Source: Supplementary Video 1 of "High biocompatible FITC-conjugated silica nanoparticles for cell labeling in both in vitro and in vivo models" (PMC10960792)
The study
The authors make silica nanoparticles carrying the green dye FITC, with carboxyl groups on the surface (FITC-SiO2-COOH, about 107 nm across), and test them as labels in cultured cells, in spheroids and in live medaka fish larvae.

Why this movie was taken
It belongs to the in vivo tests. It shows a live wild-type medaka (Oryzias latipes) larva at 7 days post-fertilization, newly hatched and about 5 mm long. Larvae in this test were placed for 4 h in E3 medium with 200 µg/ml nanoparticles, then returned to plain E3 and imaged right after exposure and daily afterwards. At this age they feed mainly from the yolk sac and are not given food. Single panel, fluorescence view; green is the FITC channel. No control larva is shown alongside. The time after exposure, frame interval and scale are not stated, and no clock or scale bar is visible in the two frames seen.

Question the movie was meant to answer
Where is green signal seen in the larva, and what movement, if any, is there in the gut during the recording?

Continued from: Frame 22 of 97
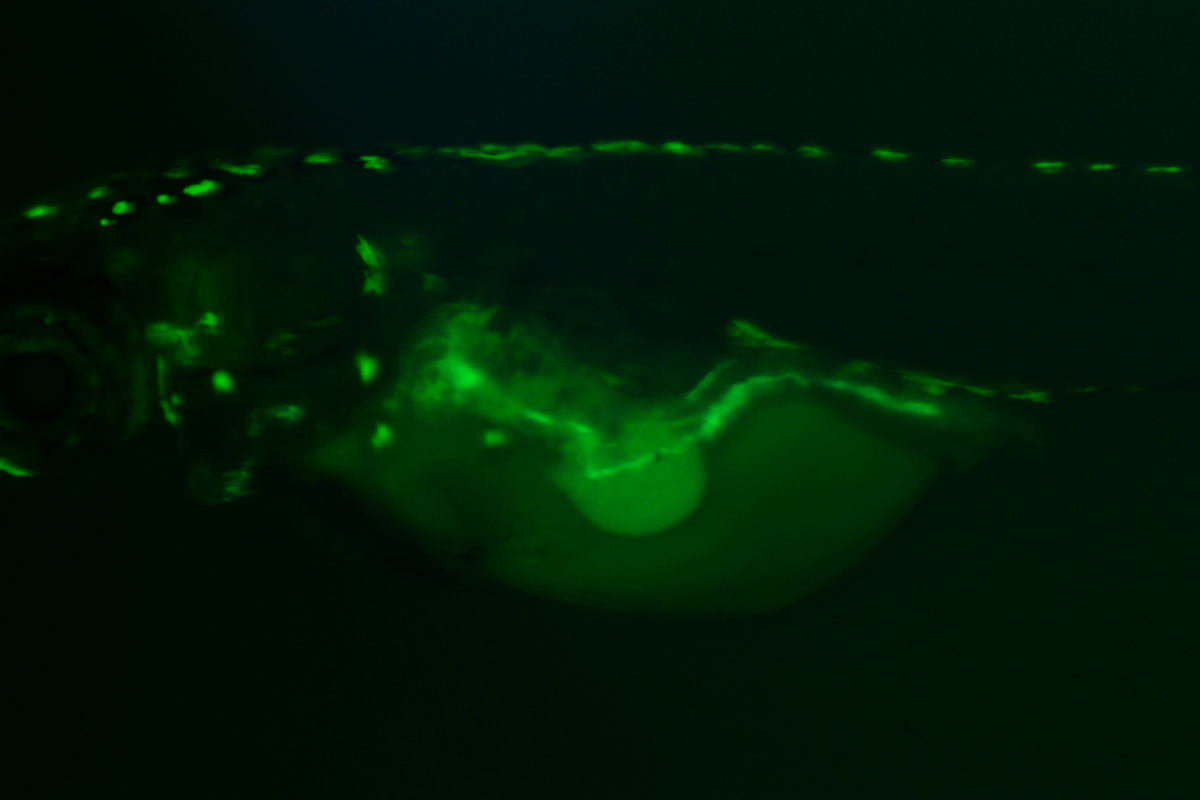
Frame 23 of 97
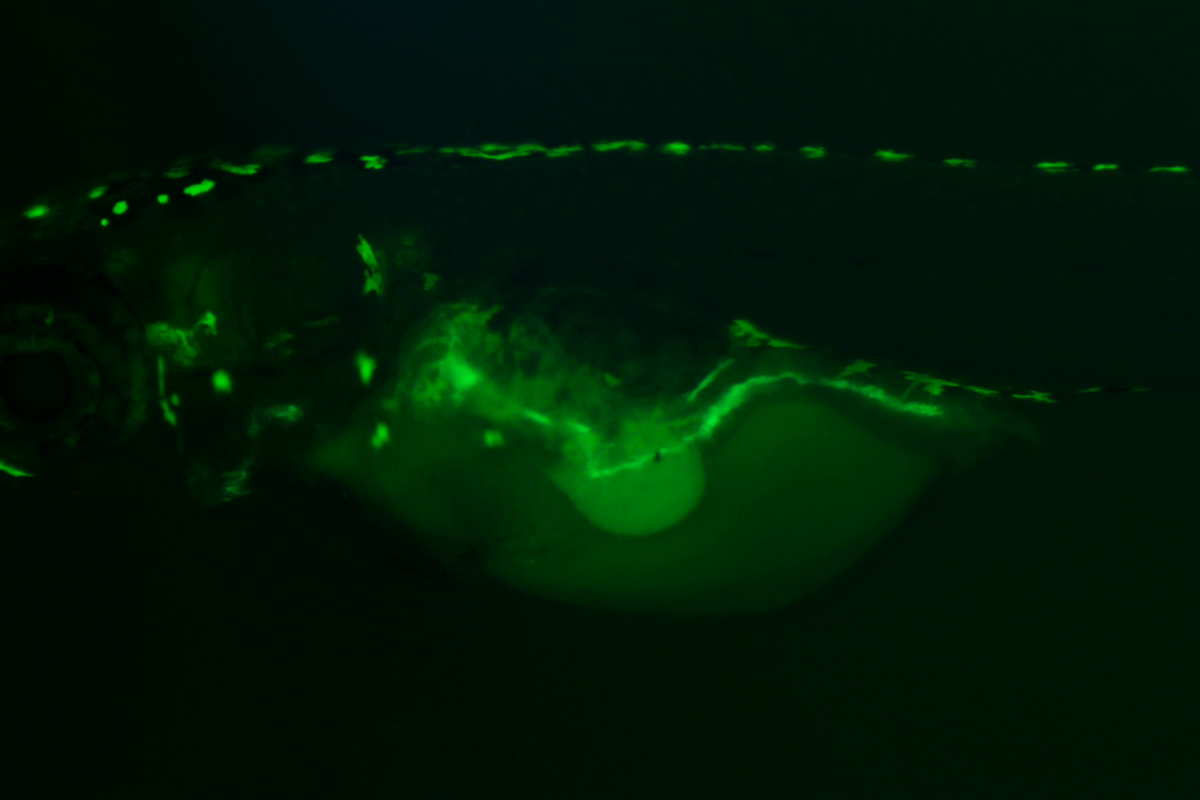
The larva has not yet come to rest, and its gut passes through the jolt with almost the same contents. Head pigment cells and the spot on the oil droplet begin to move back toward the head, but the midline cells over the abdomen, those toward the tail and the cells above the bend are carried still farther toward the vent. Parts of the trunk moving in opposite directions show a body flexing and straightening, which points to trunk muscle more than to a nudged dish. Most cells are separate again, though those above the bend remain soft.

The labelled block on the climb regains its uneven, scalloped edges, confirming that its smoothness in the last frame was motion blur. Its brightest focus stays low on the climb, so the jolt did not visibly push contents along the lumen.

The bend lies almost where it was, although the cells above it moved ventward. The far end of the strand sinks very slightly more, in keeping with the dip that was already moving toward the vent, but this is too close to the body's own movement to credit to gut muscle on this step alone.

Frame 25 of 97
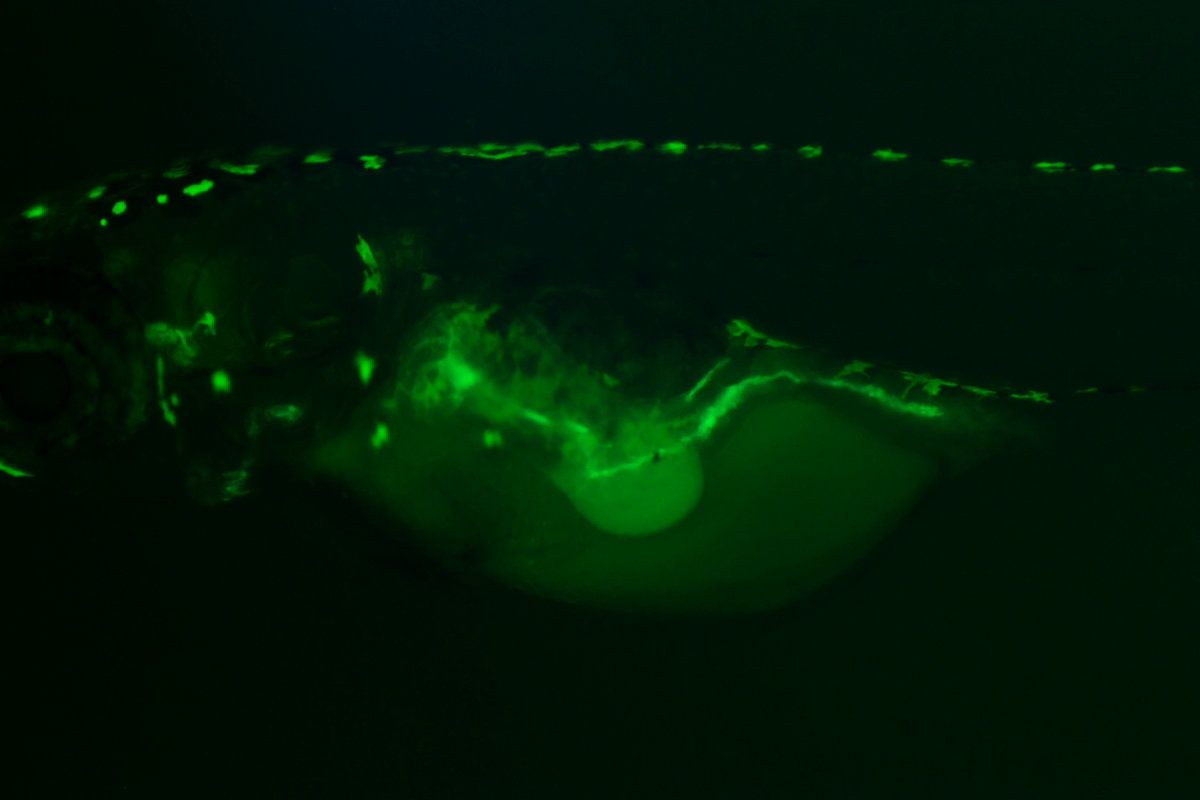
The dip in the gut wall reaches the far end of the strand near the vent while the bend it started from is already recoiling. The bend moves back toward the head by about half a tube width and rises, yet the far strand sinks slightly further. The pigment cells beside that strand drift gently headward without sinking, so its descent is local. This completes a passage of the dip along the hind gut within about seven frames, as a weak contraction travelling toward the vent would do. A fold running along a slack tube remains possible.

The larva is also still settling. The pigment cells above the bend, the oil droplet with its dark spot and, less, the dorsal midline cells slip headward, which accounts for about half of the bend's recoil.

The labelled block keeps its scalloped outline, with its brightest focus low on the climb. The short limb just past the bend becomes crisper, but pigment cells sharpen too, so better focus is at least as likely as wall tightening. The strand is only slightly brighter overall than before the dip set out, and no bolus is seen moving with it: the wall movement travels, but clear propulsion of contents is not shown.

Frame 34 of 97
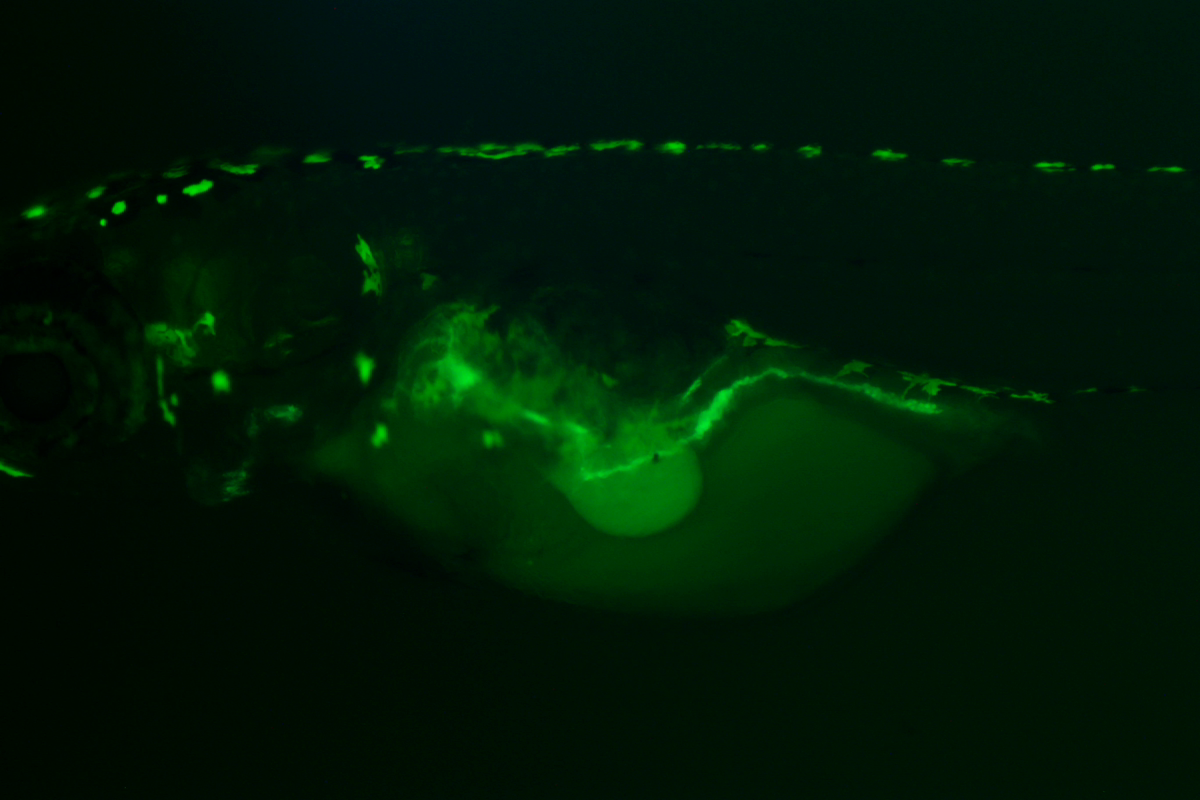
The gut wall has probably tightened above the labelled block, gathering its contents on the lower climb. The block, which tapered gradually toward the bend, becomes a compact segment with an abrupt upper edge and a narrow, uneven neck above it. Circular muscle squeezing that neck would do this.

The bend meanwhile returns toward the head and rises, and the strand toward the vent rises and slips back after it. The pigment cells settle headward too, but by only a small part of that distance. The displacement left by the travelling dip is therefore largely undone, which supports back-and-forth motility over steady propulsion, although yolk shifting beneath the gut could contribute. The strand now reaches closer to the bend, but moving with the wall would explain that without flow, and its brightness falls back to where it began.

The thin strand beside the climb slides headward with the bend, much farther than the pigment cells, so it is tied to the gut. It fades along its upper half while its lower part stays bright, which could be a second gut loop narrowing, or tilt and focus. Net transport remains unproven.

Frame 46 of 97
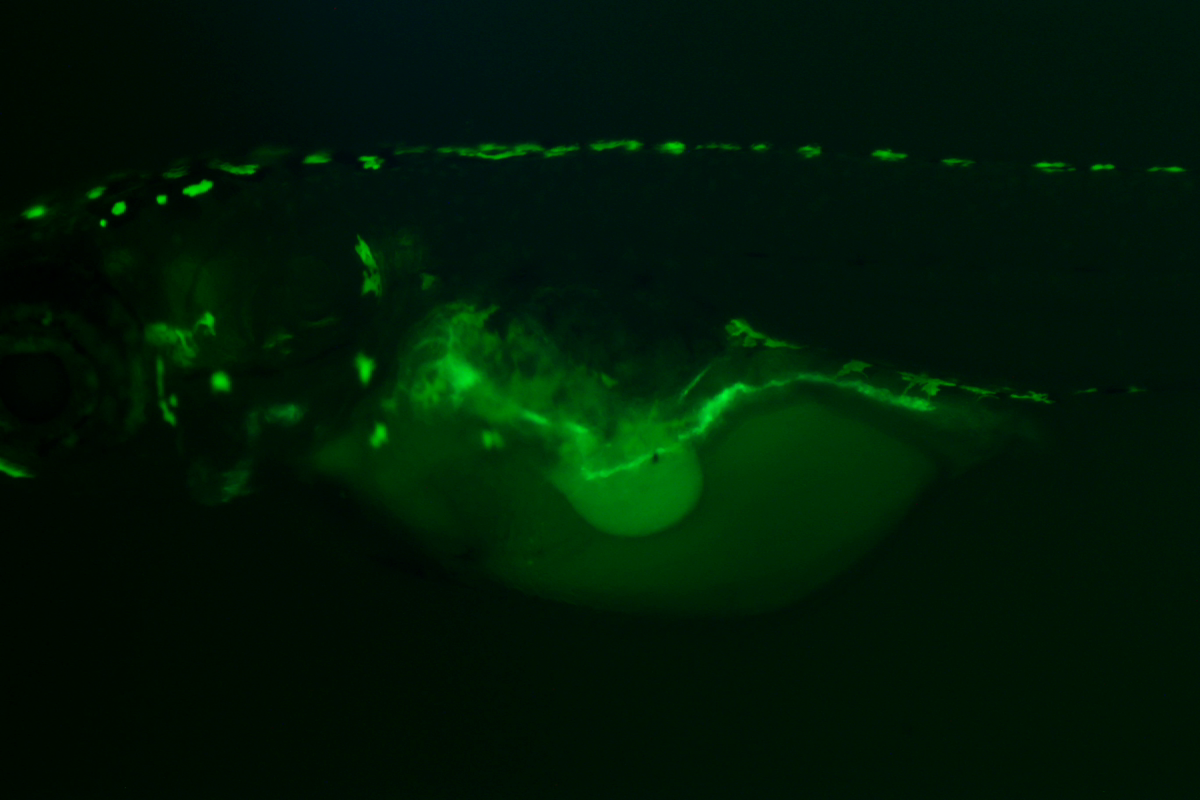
The gut now gives its best evidence so far of contents shifting toward the vent, though only over a short distance. The labelled block, gathered low on the climb, stretches upward and ends as a broad segment reaching a new shoulder, leaving a thinner trail below. Circular muscle tightening behind the block while the wall ahead relaxes would do this. The pigment cells above, the dorsal midline cells and the spot on the oil droplet stay put.

The wall moves too, mostly late in the interval: the smooth bend sags into that shoulder, with a thin, wavy stretch beyond it. The yolk crest beneath flattens and shifts ventward. Longitudinal shortening could buckle the tube and draw block and bend together, so flow through the lumen is only probable. The strand toward the vent shifts slightly headward without gaining obvious content, so no bolus has reached the hindgut.

The thin strand beside the climb slims to an even line, consistent with a narrowing loop or with tilt.

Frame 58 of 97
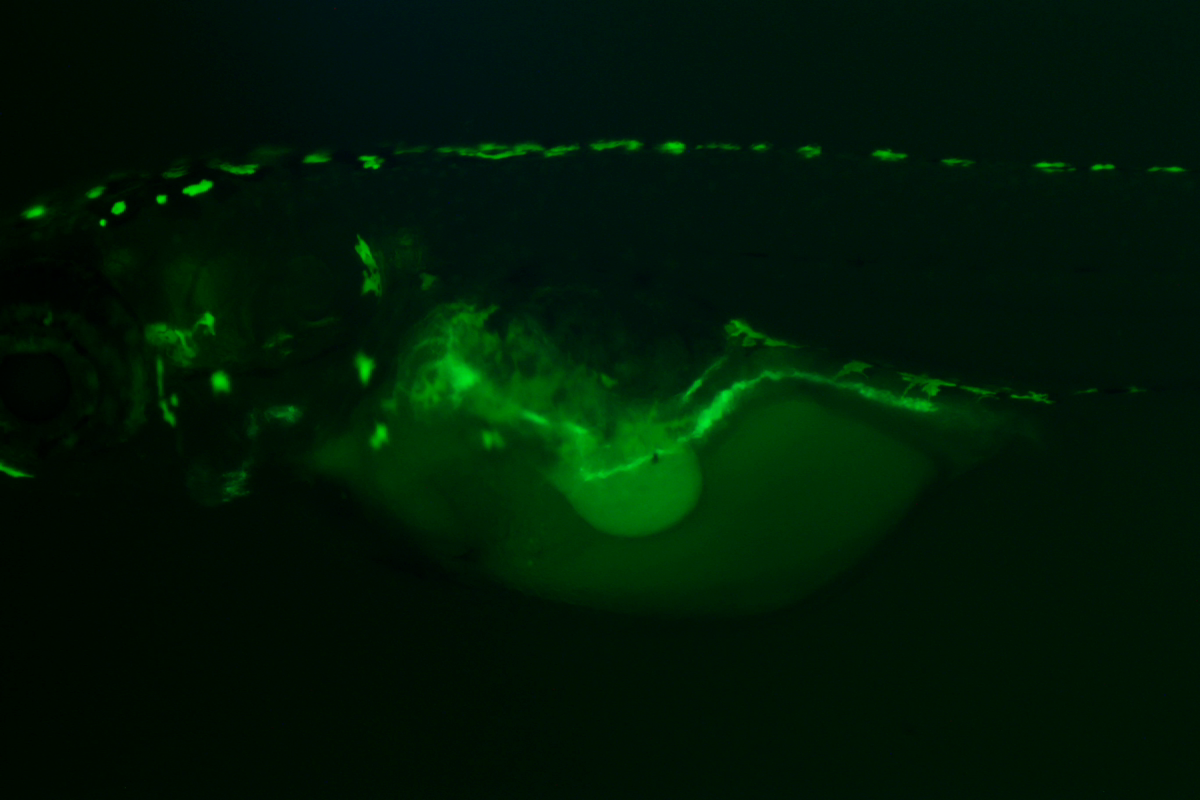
The gut sends a second, weaker dip toward the vent and then springs back. As the shoulder over the yolk opens out, mostly in the first half of the interval, the lowest point of the tube moves from the bend to just beyond it and then into the near part of the strand within about five frames, fading before it reaches the far end. The pigment cells above, the dorsal midline cells and the spot on the oil droplet hold their places, so this time no body twitch can have started it. Its order and pace match the earlier dip, which favours a weak muscle contraction travelling toward the vent, although a fold released by yolk recoil could also run that way.

The block on the climb and the thin strand beside it are drawn ventward until about frame 52, then return. The bend rises into a smooth arch, and the block ends broader and lower, with a narrower, beaded neck above it. Contents that seemed to advance have not stayed there, and the strand toward the vent shows no clear bolus, so mixing is likelier than net propulsion.

The thin strand thickens low down and reappears farther up, so its earlier slimming was reversible, perhaps a loop refilling or tilting back into focus.

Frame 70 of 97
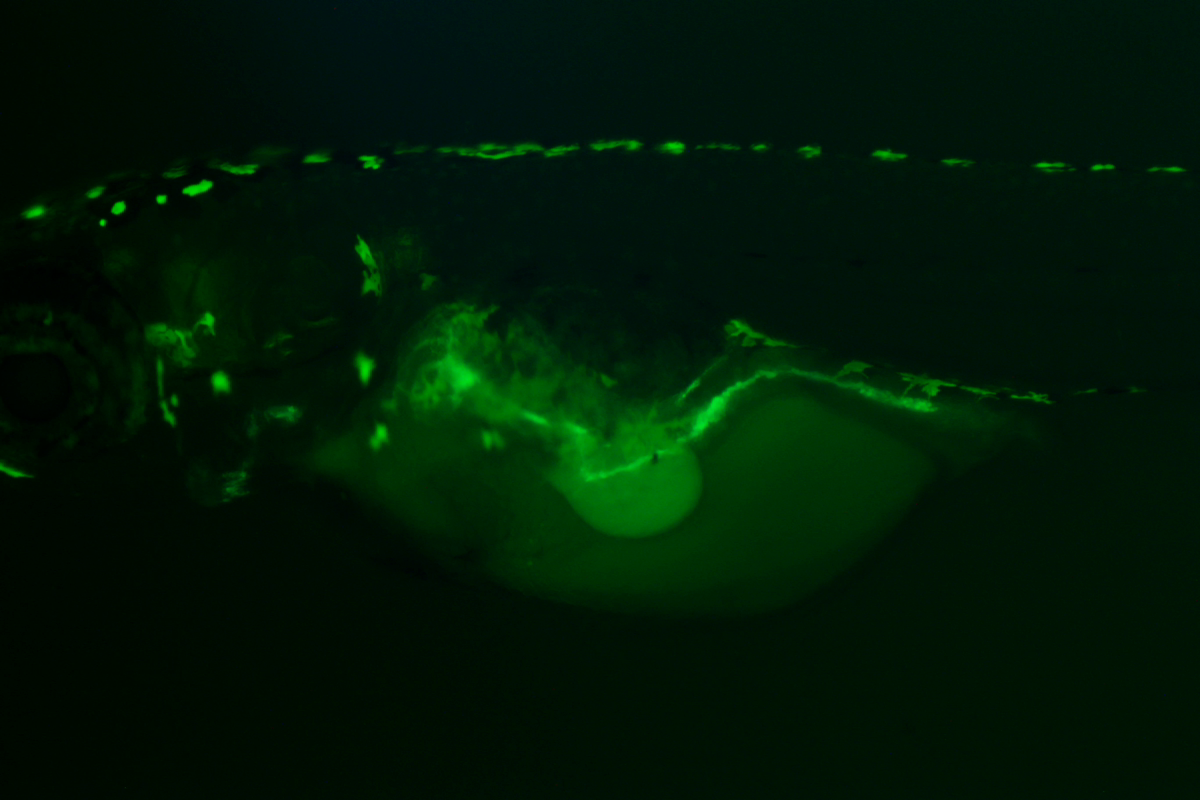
The gut wall is still working gently, continuing its recoil toward the head rather than sending contents onward. The bend over the yolk creeps slightly headward, and the neck below it becomes longer and smoother, while the brightest upper part of the labelled block settles a little lower on the climb. Modest circular tone along the neck, with longitudinal muscle relaxing, could produce this. The pigment cells above, the oil droplet and its dark spot hold their places, so the movement is local, although the yolk could still be carrying a passive tube.

Just past the bend, the labelled line thins to a weak gap before resuming toward the vent, consistent with a narrowed lumen or a tilt in the wall. The thin strand beside the climb also slips slightly down and headward and slims, so it may move with the gut. The strand near the vent gains no obvious content, which again favours local mixing over net propulsion.

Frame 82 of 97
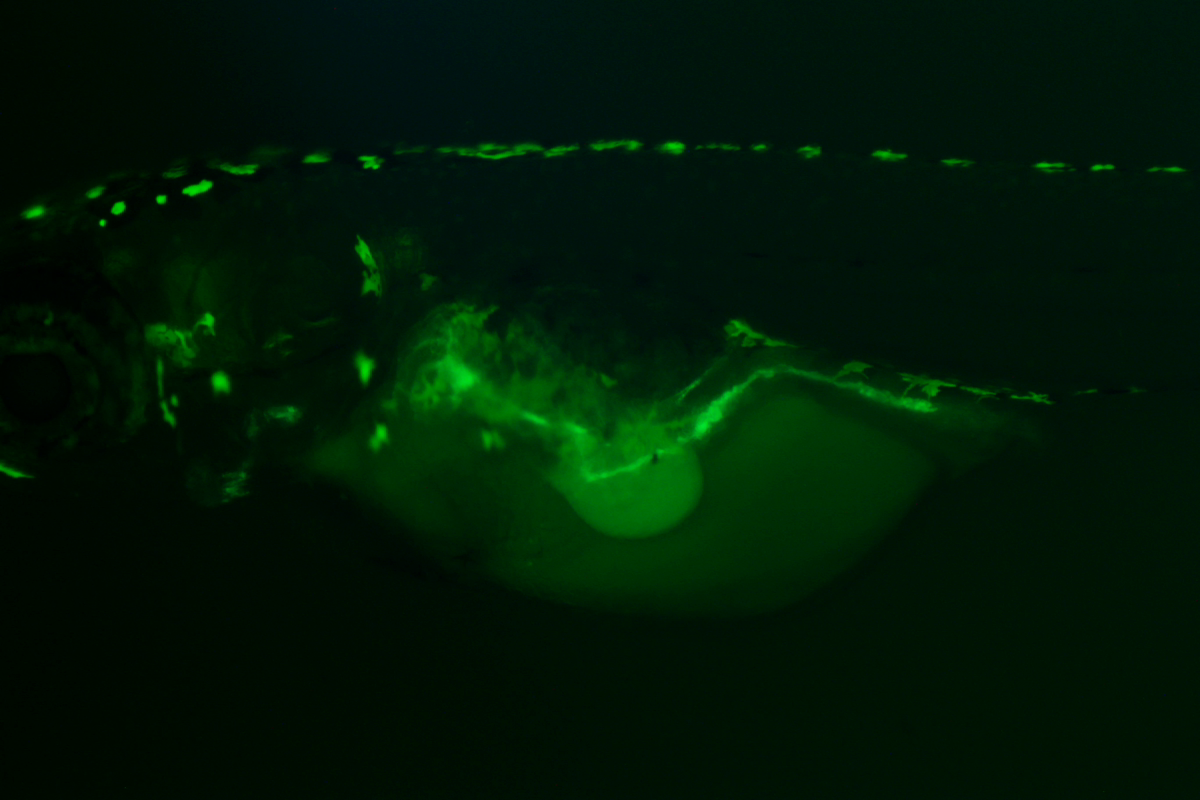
The gut wall is probably holding its contents low on the climb, and they spread within that stretch rather than moving on toward the vent. The labelled block becomes broader and more scalloped, and its brightest parts lie slightly lower, with a fainter neck above and a clearer pinch below, near the oil droplet. Relaxed circular muscle around the block, with tone on either side, would produce this, although tilt could also broaden it. The pigment cells above, the oil droplet and its dark spot stay in place, so the larva has not carried the gut along.

The bend hardly moves and the yolk crest keeps its shape, so the headward recoil has largely stopped. The weak gap just past the bend is now bridged by a thin line. A slight reopening of the lumen or a change in wall angle could do this, but the strand toward the vent does not visibly fill. This again suits local mixing better than propulsion.

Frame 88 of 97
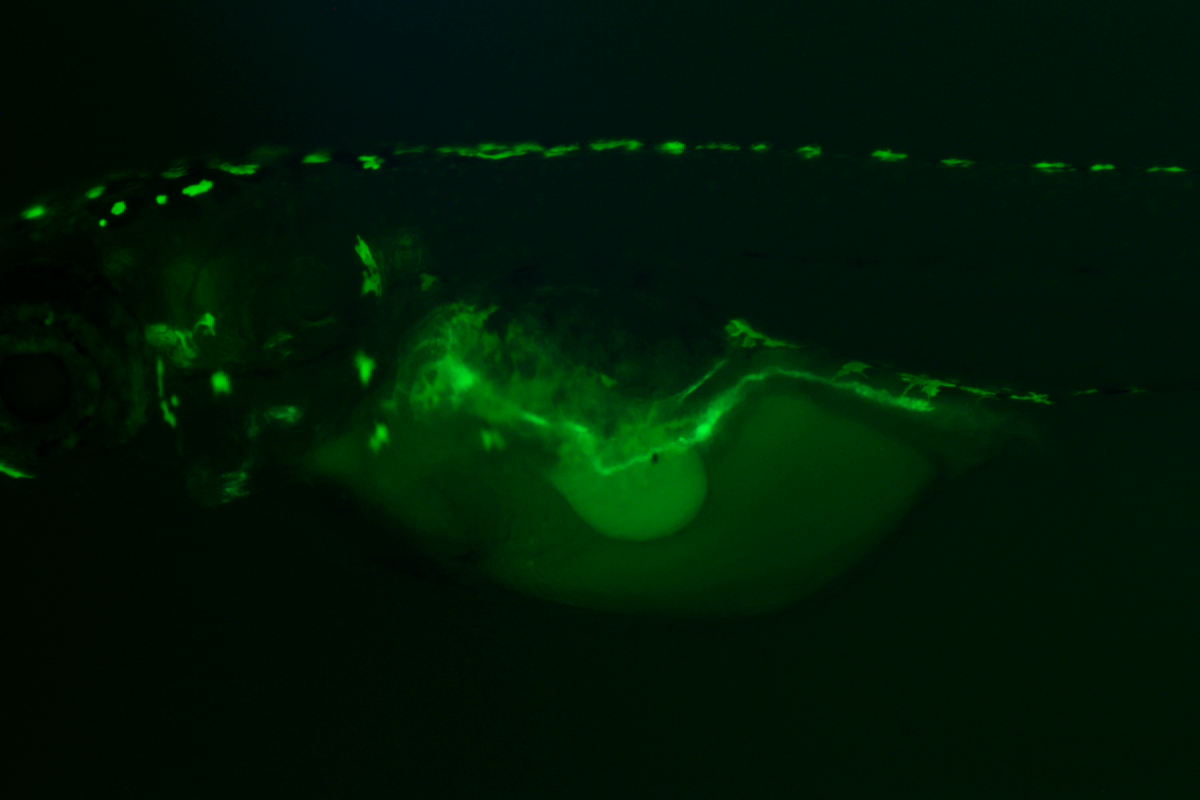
The climb over the yolk now shortens from both ends, the clearest sign so far of active longitudinal muscle. Where the labelled line crosses the oil droplet, its front corner moves more than a tube width toward the climb and rises, while the bend comes about a tube width toward the head to meet it. The stretch between them loses roughly an eighth of its length, and the strand beyond the bend is drawn headward as well. The pigment cells and the spot on the droplet hold still, so the larva has not moved. The droplet bulges on its ventward and ventral sides while its headward edge stays put, as if squeezed; yolk and droplet therefore deform with the gut, and which of them leads is not settled.

On the climb, the scalloped block becomes smoother and fainter above, and late in the interval its brightness concentrates at the lower end. Circular muscle could squeeze particles down there, although tilt could mimic it. The pinch below is now bridged by signal, suggesting a brief constriction that has eased.

The bend sags slightly, and the thin strand beside the climb becomes longer and more even. The strand near the vent does not fill, so mixing remains likelier than propulsion.

